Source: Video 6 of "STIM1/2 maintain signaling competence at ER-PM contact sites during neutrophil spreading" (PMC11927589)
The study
The authors ask whether Stim1 and Stim2, proteins of the endoplasmic reticulum that sense its calcium content, affect calcium signals, actin and cell shape when mouse neutrophils meet a solid surface. They compare cells with and without the two proteins.

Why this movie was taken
It is the wild-type (control) recording for a comparison of cell shape. The cells are bone marrow cells from a Cebpa+/+;Stim1fl/fl;Stim2fl/fl mouse, which has no Cre recombinase and so keeps Stim1 and Stim2. They were plated on glass coated with poly-L-lysine; no added stimulus is mentioned. Single panel, differential interference contrast (DIC, transmitted light), 63× magnification, no fluorescent marker. Flushed marrow contains other cell types; the paper identifies neutrophils by Ly6G staining afterwards, which is not shown here. One image every 2 s; the printed clock (min:s) runs from 00:00 to 14:58. Scale bar 15 µm. The temperature of this recording is not stated.

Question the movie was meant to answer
What do the shape and outline of wild-type cells do over time on the coated glass, and do all cells behave alike?

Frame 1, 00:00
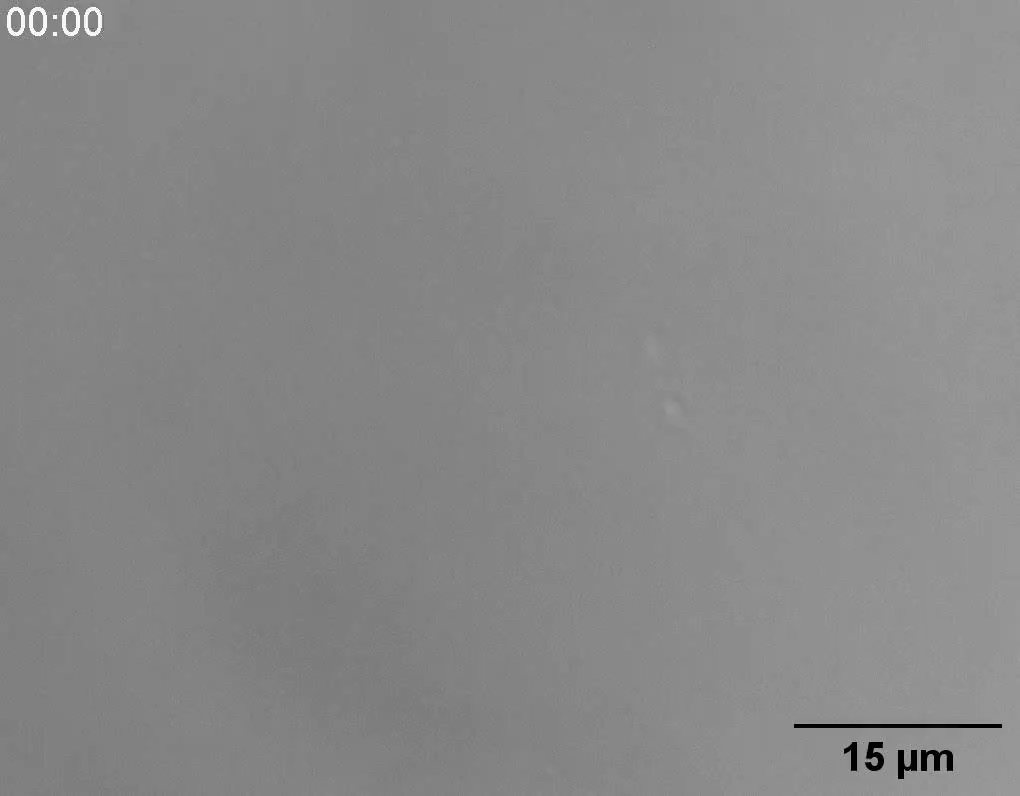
The system is a suspension of mouse marrow cells about to meet a solid surface. At this moment no cell has reached it: the focal plane at the glass holds no cell outline, only two specks about 1 µm across, far too small to be neutrophils and probably debris or cell fragments. The broad, soft shadows may be cells still sinking above the focal plane, or just uneven illumination.

Neutrophils circulate as roughly round cells with spare membrane stored in surface folds. In other work, contact with a surface engages adhesion receptors such as β2 integrins, and actin polymerisation then pushes out a thin lamella that flattens the cell. Poly-L-lysine is positively charged and holds the negatively charged cell surface without a specific ligand, so adhesion can start without an added stimulus. Calcium normally joins in: when the endoplasmic reticulum store empties, Stim1 and Stim2 cluster, open Orai channels in the plasma membrane and let calcium enter, which can influence actin and myosin.

These cells keep both Stim proteins, so they set the normal pattern of landing, spreading and outline change for comparison with cells lacking them. DIC shows shape, not calcium or actin, and without Ly6G staining each arriving cell's identity will be provisional.

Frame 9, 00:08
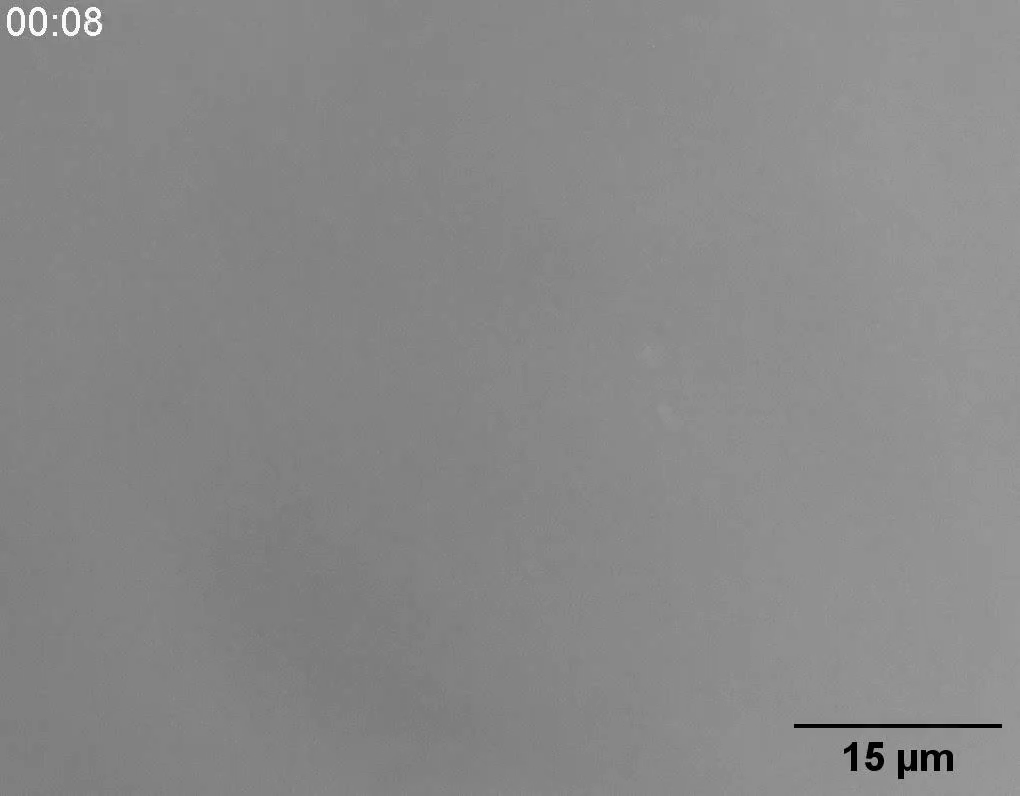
The cells have still not reached the glass: no cell outline appears at the focal plane, so adhesion and spreading have not begun here and there is no wild-type shape to read yet. The two specks lose contrast together and shift by only about half a micrometre. This fits a small change of focus, or slight movement of loosely held debris, rather than anything a cell is doing.

The broad shadows now look less likely to be sinking cells. A neutrophil, slightly denser than medium, should fall very roughly 2–3 µm per second by a simple settling estimate, or about 20 µm over these 8 s, yet the shadows have neither sharpened nor clearly moved. Uneven illumination is the simpler explanation, although cells far above the focal plane cannot be excluded. The absence of cells therefore probably reflects the wait for settling, and says nothing about how well these cells adhere.

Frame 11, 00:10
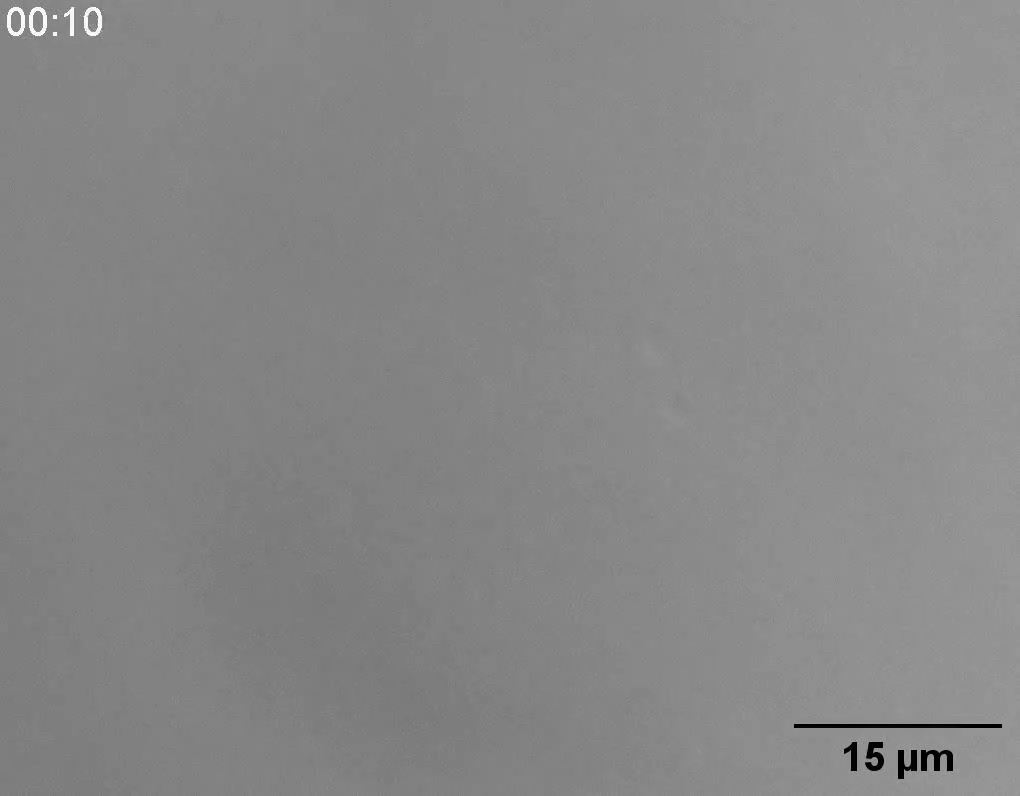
The marrow cells have still not reached the glass: no cell outline has appeared in these 2 s, so adhesion and spreading remain unobserved. The broad shadow is at most slightly fainter and no sharper, which gives no sign of a cell descending into focus.

The two specks keep their places to within about half a micrometre, while their appearance shifts from soft bright spots to faint light-and-dark relief, as a small focus change would produce. A free particle about 1 µm across should wander a few micrometres by Brownian motion over the 10 s so far, so the specks are probably stuck to the surface. If so, the focal plane lies close to the glass, and the poly-L-lysine may be what holds them, though this passive sticking says nothing about the receptor- and actin-driven response of a living neutrophil.

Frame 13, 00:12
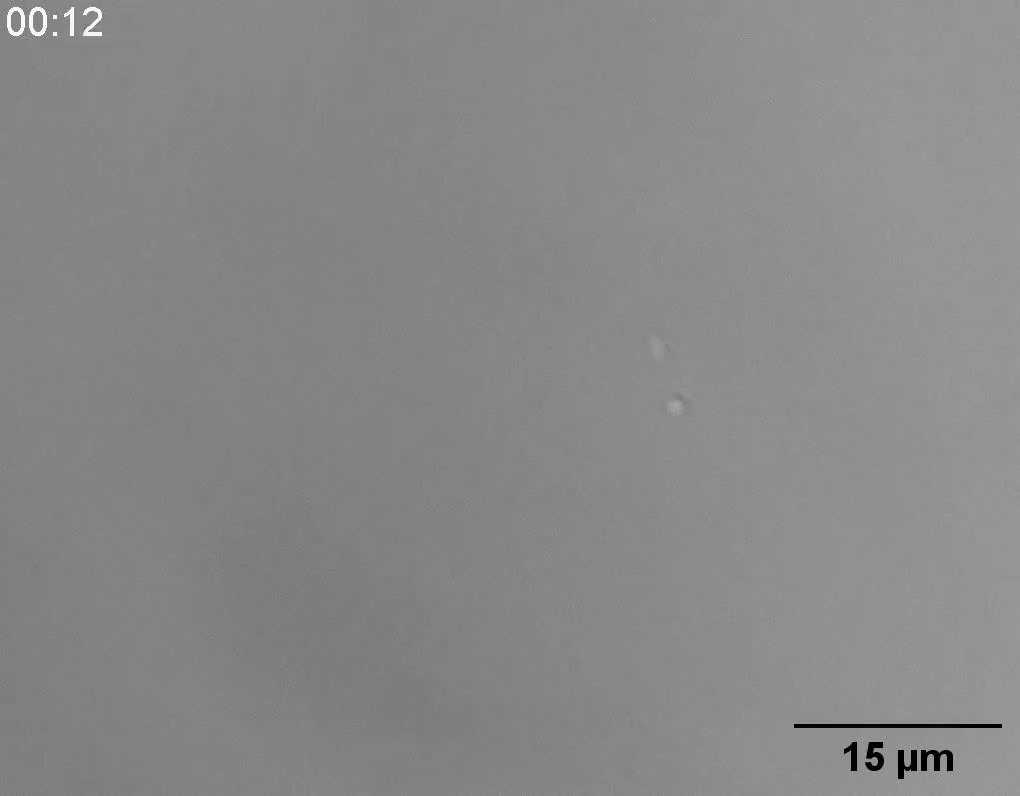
The cells have still not reached the glass: after 12 s no outline has entered the focal plane, so this control recording has no adhesion or spreading to report yet.

The two specks again stand out as compact bright spots, the lower with a dark rim, but neither has moved more than about a third of a micrometre. Their contrast fell and has now recovered while their positions held, which fits the focus wavering around particles fixed to the surface and supports the earlier view that they are stuck. They show no growth or new outline, so nothing suggests they are the first contact points of a landing cell, whose footprint would be expected to widen as actin pushes the membrane outward.

The broad shadow is no sharper, which again favours uneven illumination, though cells well above the focal plane remain possible.

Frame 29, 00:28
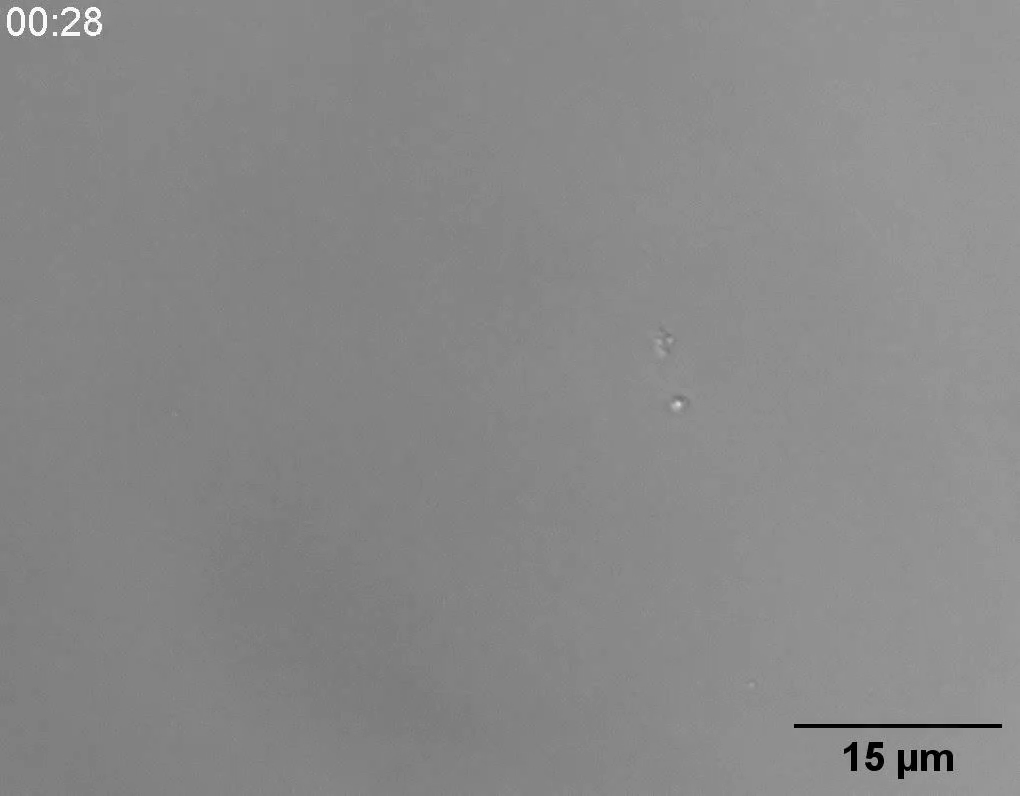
The marrow cells have still not reached the glass after 28 s. No cell outline has entered the focal plane, so there is still no wild-type adhesion or spreading to describe.

The particles sharpen steadily while holding their places. The upper one resolves into a cluster of a few submicrometre granules, about 2 µm long in all, so the earlier description of it as a single speck was too simple. A much smaller speck, faint from about 00:20, then stays fixed, and another is barely visible on the far side of the field. Such small particles sink very slowly, so their appearance as the others sharpen fits the focus moving closer to the glass better than new arrivals.

The cluster could be debris, a cell fragment or perhaps a platelet, which marrow also contains. It puts out no lamella and its footprint does not clearly widen, so its change in appearance is no evidence of actin-driven spreading.

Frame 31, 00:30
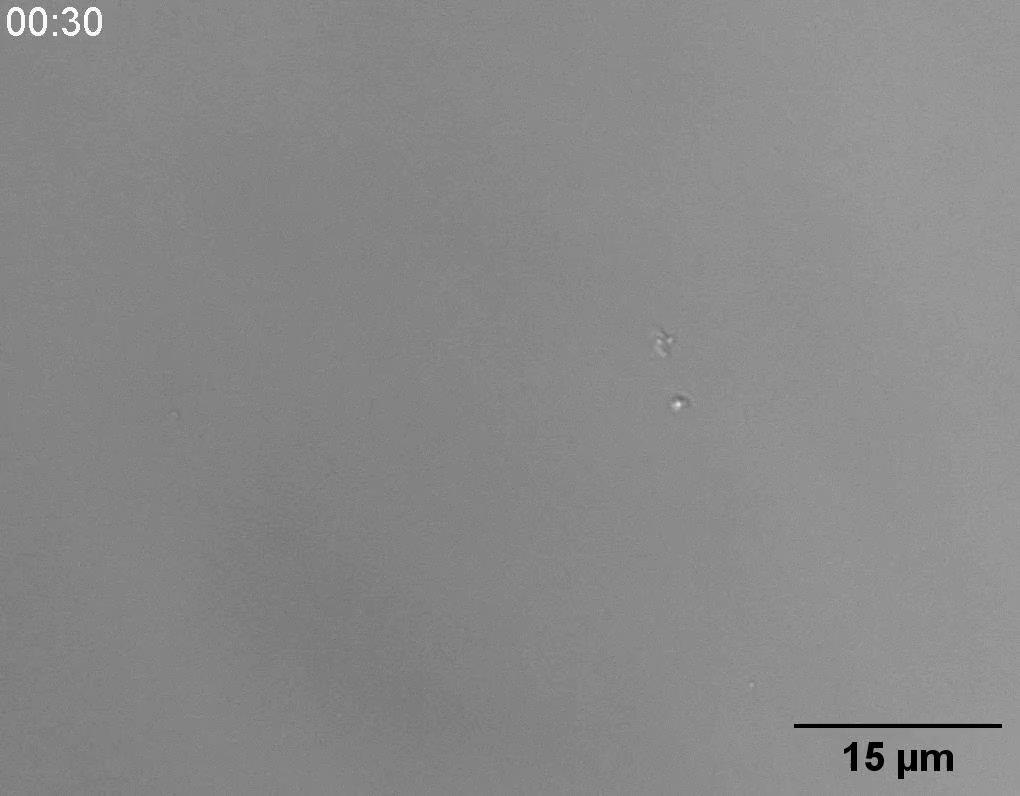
The marrow cells have still not reached the glass at 30 s: no cell outline has appeared in these 2 s, so wild-type adhesion and spreading remain unobserved. By the rough settling estimate given earlier, a cell would have sunk about 60–90 µm by now. Probably none started within that height above this small field, unless currents in the medium are keeping cells aloft. The broad shadow has kept its place and softness throughout, which further favours uneven illumination over a descending cell.

The granules in the cluster are slightly crisper, and the faint speck on the far side of the field is a little clearer, yet all the particles hold their positions. This fits a continuing small focus change around stuck material. The cluster extends no lamella or filopodium, so it still shows no sign of active, actin-driven behaviour.

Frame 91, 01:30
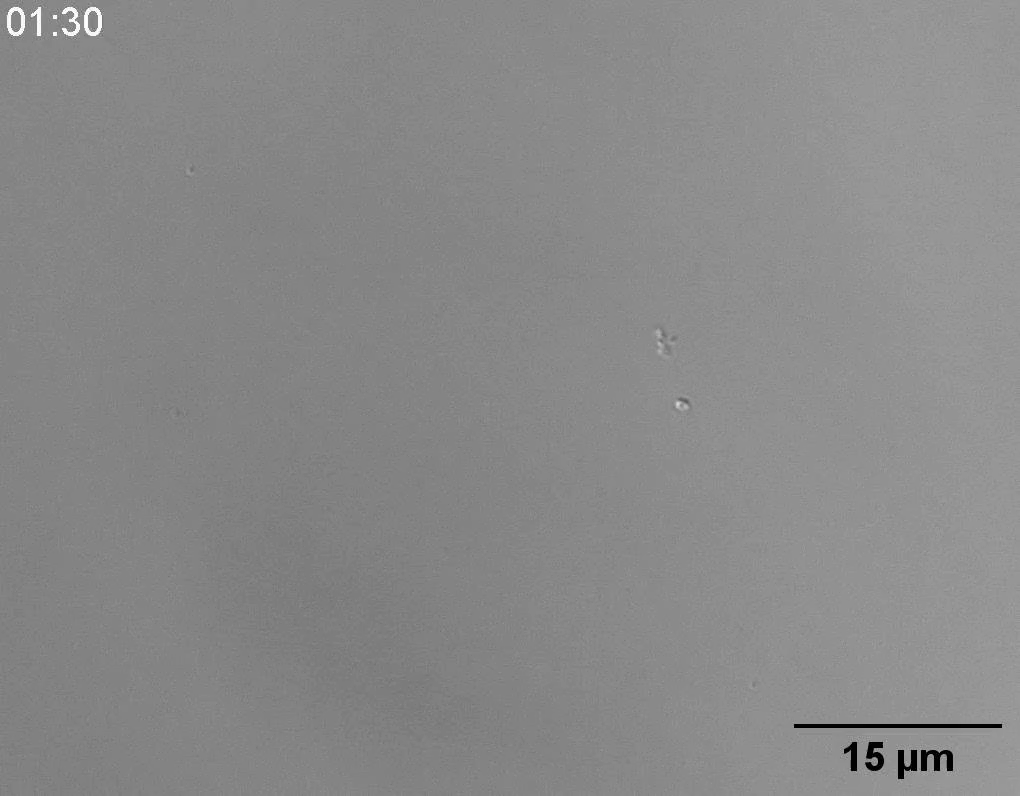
The marrow cells have still not reached the glass at 01:30, but the medium is probably carrying some of them past overhead. A broad, unfocused ring crosses the field at about 00:40–00:44 and a second at 00:56–01:00. The second shifts nearly 30 µm in 2 s, several times faster than the 2–3 µm per second expected for sinking, so it must be moving with a current. Both look like rounded bodies well above the glass, probably cells, but they are too blurred to identify and neither comes into focus. The empty surface therefore probably reflects this flow, as well as how few cells lie above so small a field, and says nothing about adhesiveness.

One submicrometre particle appears by about 00:56 and then stays put. Because other stuck particles were already in focus, it may have newly settled and been caught by the poly-L-lysine. The older cluster and its neighbour sharpen into separate granules and a rimmed body about 1 µm across, without growing or extending protrusions, which still fits debris or cell fragments rather than a cell spreading by actin polymerisation.

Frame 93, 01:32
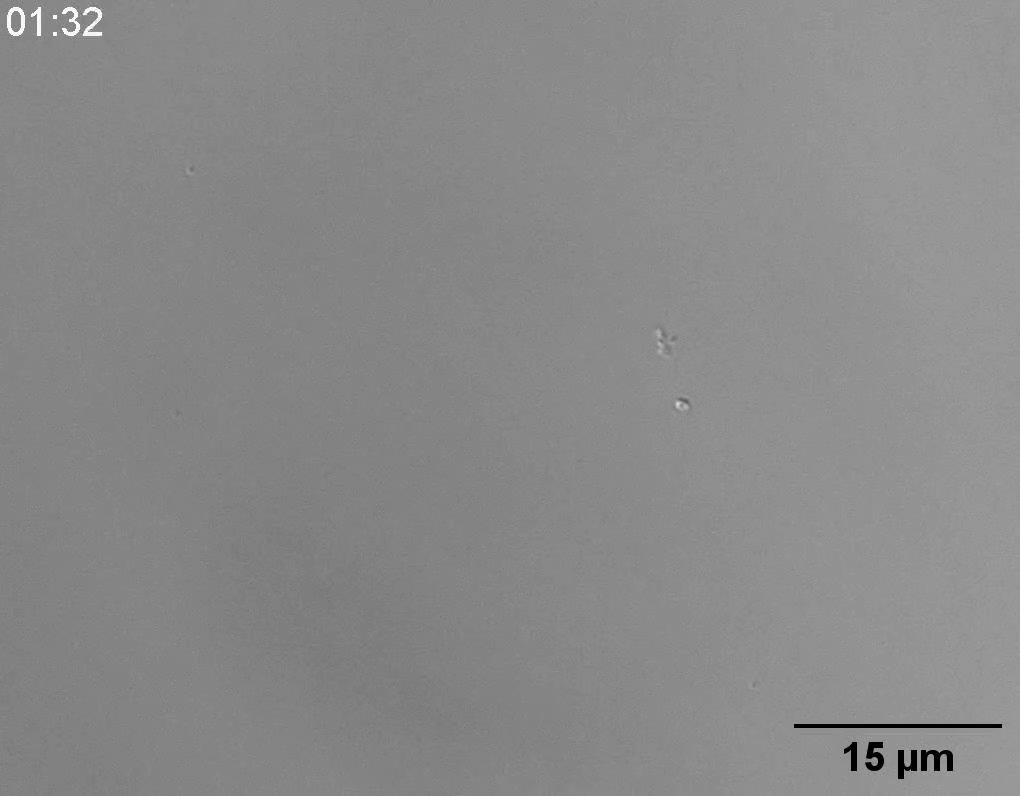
The marrow cells have still not reached the glass at 01:32, and nothing visibly changed in these 2 s, so wild-type adhesion and spreading remain unobserved. The granule cluster, its rimmed neighbour and the three smaller specks all keep their places and outlines. A free submicrometre particle would typically wander by more than a micrometre in 2 s, so their stillness again fits passive capture, probably by the poly-L-lysine.

With the particles now in good focus, a cell attached here should be easy to see, so the surface within this field is truly empty rather than out of view. The cluster shows no ruffling or protrusion, but 2 s is too short to weigh much: in other work, neutrophil lamellae advance only a fraction of a micrometre in that time. The lack of growth over the preceding minute and a half is the better evidence against a spreading cell.

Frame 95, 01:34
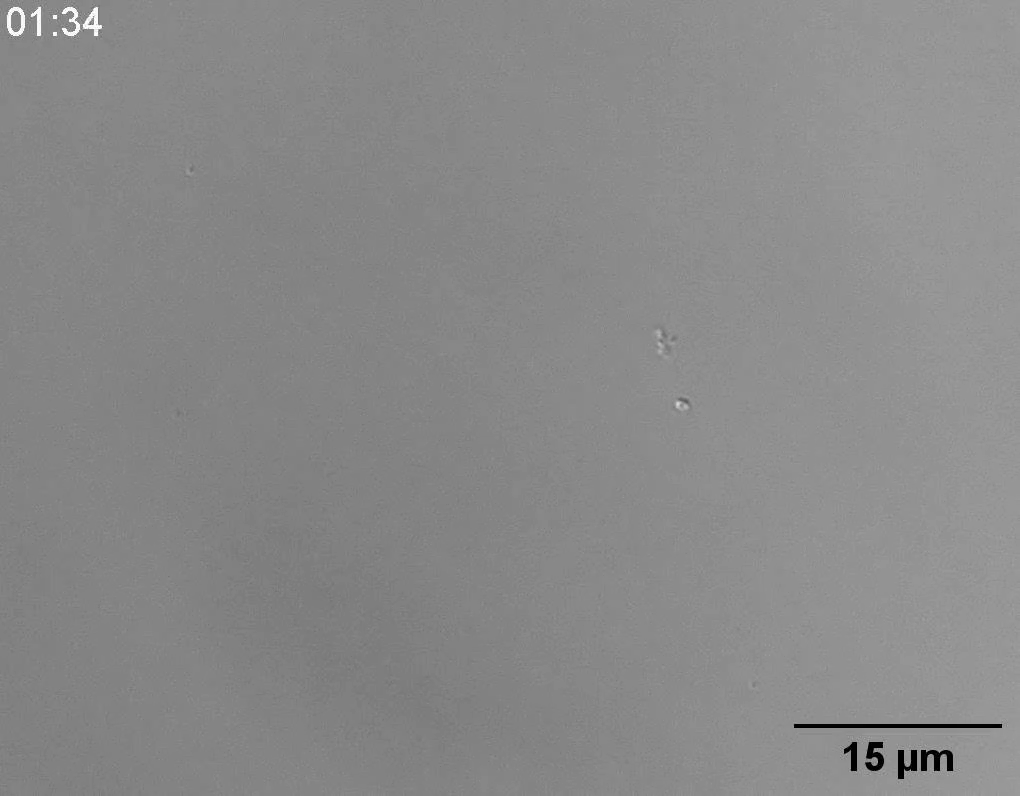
The marrow cells have still not reached the glass at 01:34, and nothing visibly changed in these 2 s, so wild-type adhesion and spreading remain unobserved. The granule cluster, its rimmed neighbour and the three fainter specks keep their places and outlines, and no new shadow or edge suggests a cell about to land.

The stillness again fits small material held passively on the coated surface. It tells us nothing about how Stim-containing cells signal or reshape, because no cell has yet made the contact that would start receptor engagement and actin-driven spreading. The delay probably still reflects how few cells lie above this small field and a current that has carried some of them past.

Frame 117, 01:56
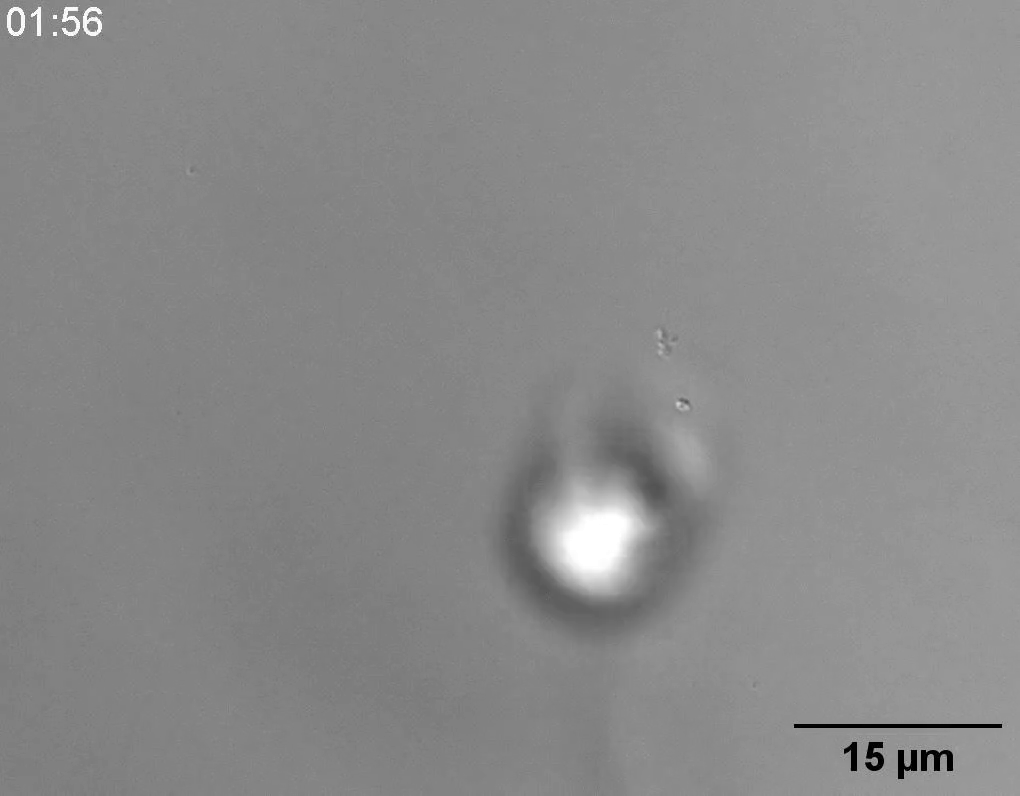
The first cell is now sinking toward the glass but has probably not landed. Faint bands at 01:48 become a broad ring roughly 20 µm across at 01:52, then a compact bright centre about 8 µm wide inside a dark rim. The stuck particles stay sharp throughout, so the cell is approaching the focal plane rather than the focus moving to the cell.

Between 01:52 and 01:56 the cell's image also shifts sideways by about 7 µm, or nearly 2 µm per second. Neutrophil crawling in other work is several-fold slower, so the medium is probably carrying this cell, with no grip on the surface yet. The bright centre is light focused by a rounded body and the side patch may also be optical, so neither shows spreading or protrusion. Cell type remains unknown.

This ring tightens as it drifts, whereas the bodies that crossed before 01:02 stayed broad and moved several times faster. Flow is normally weaker close to a wall, so this cell has probably sunk into slower fluid, though the current itself may also have eased. A new faint band beyond this cell may be another approaching.

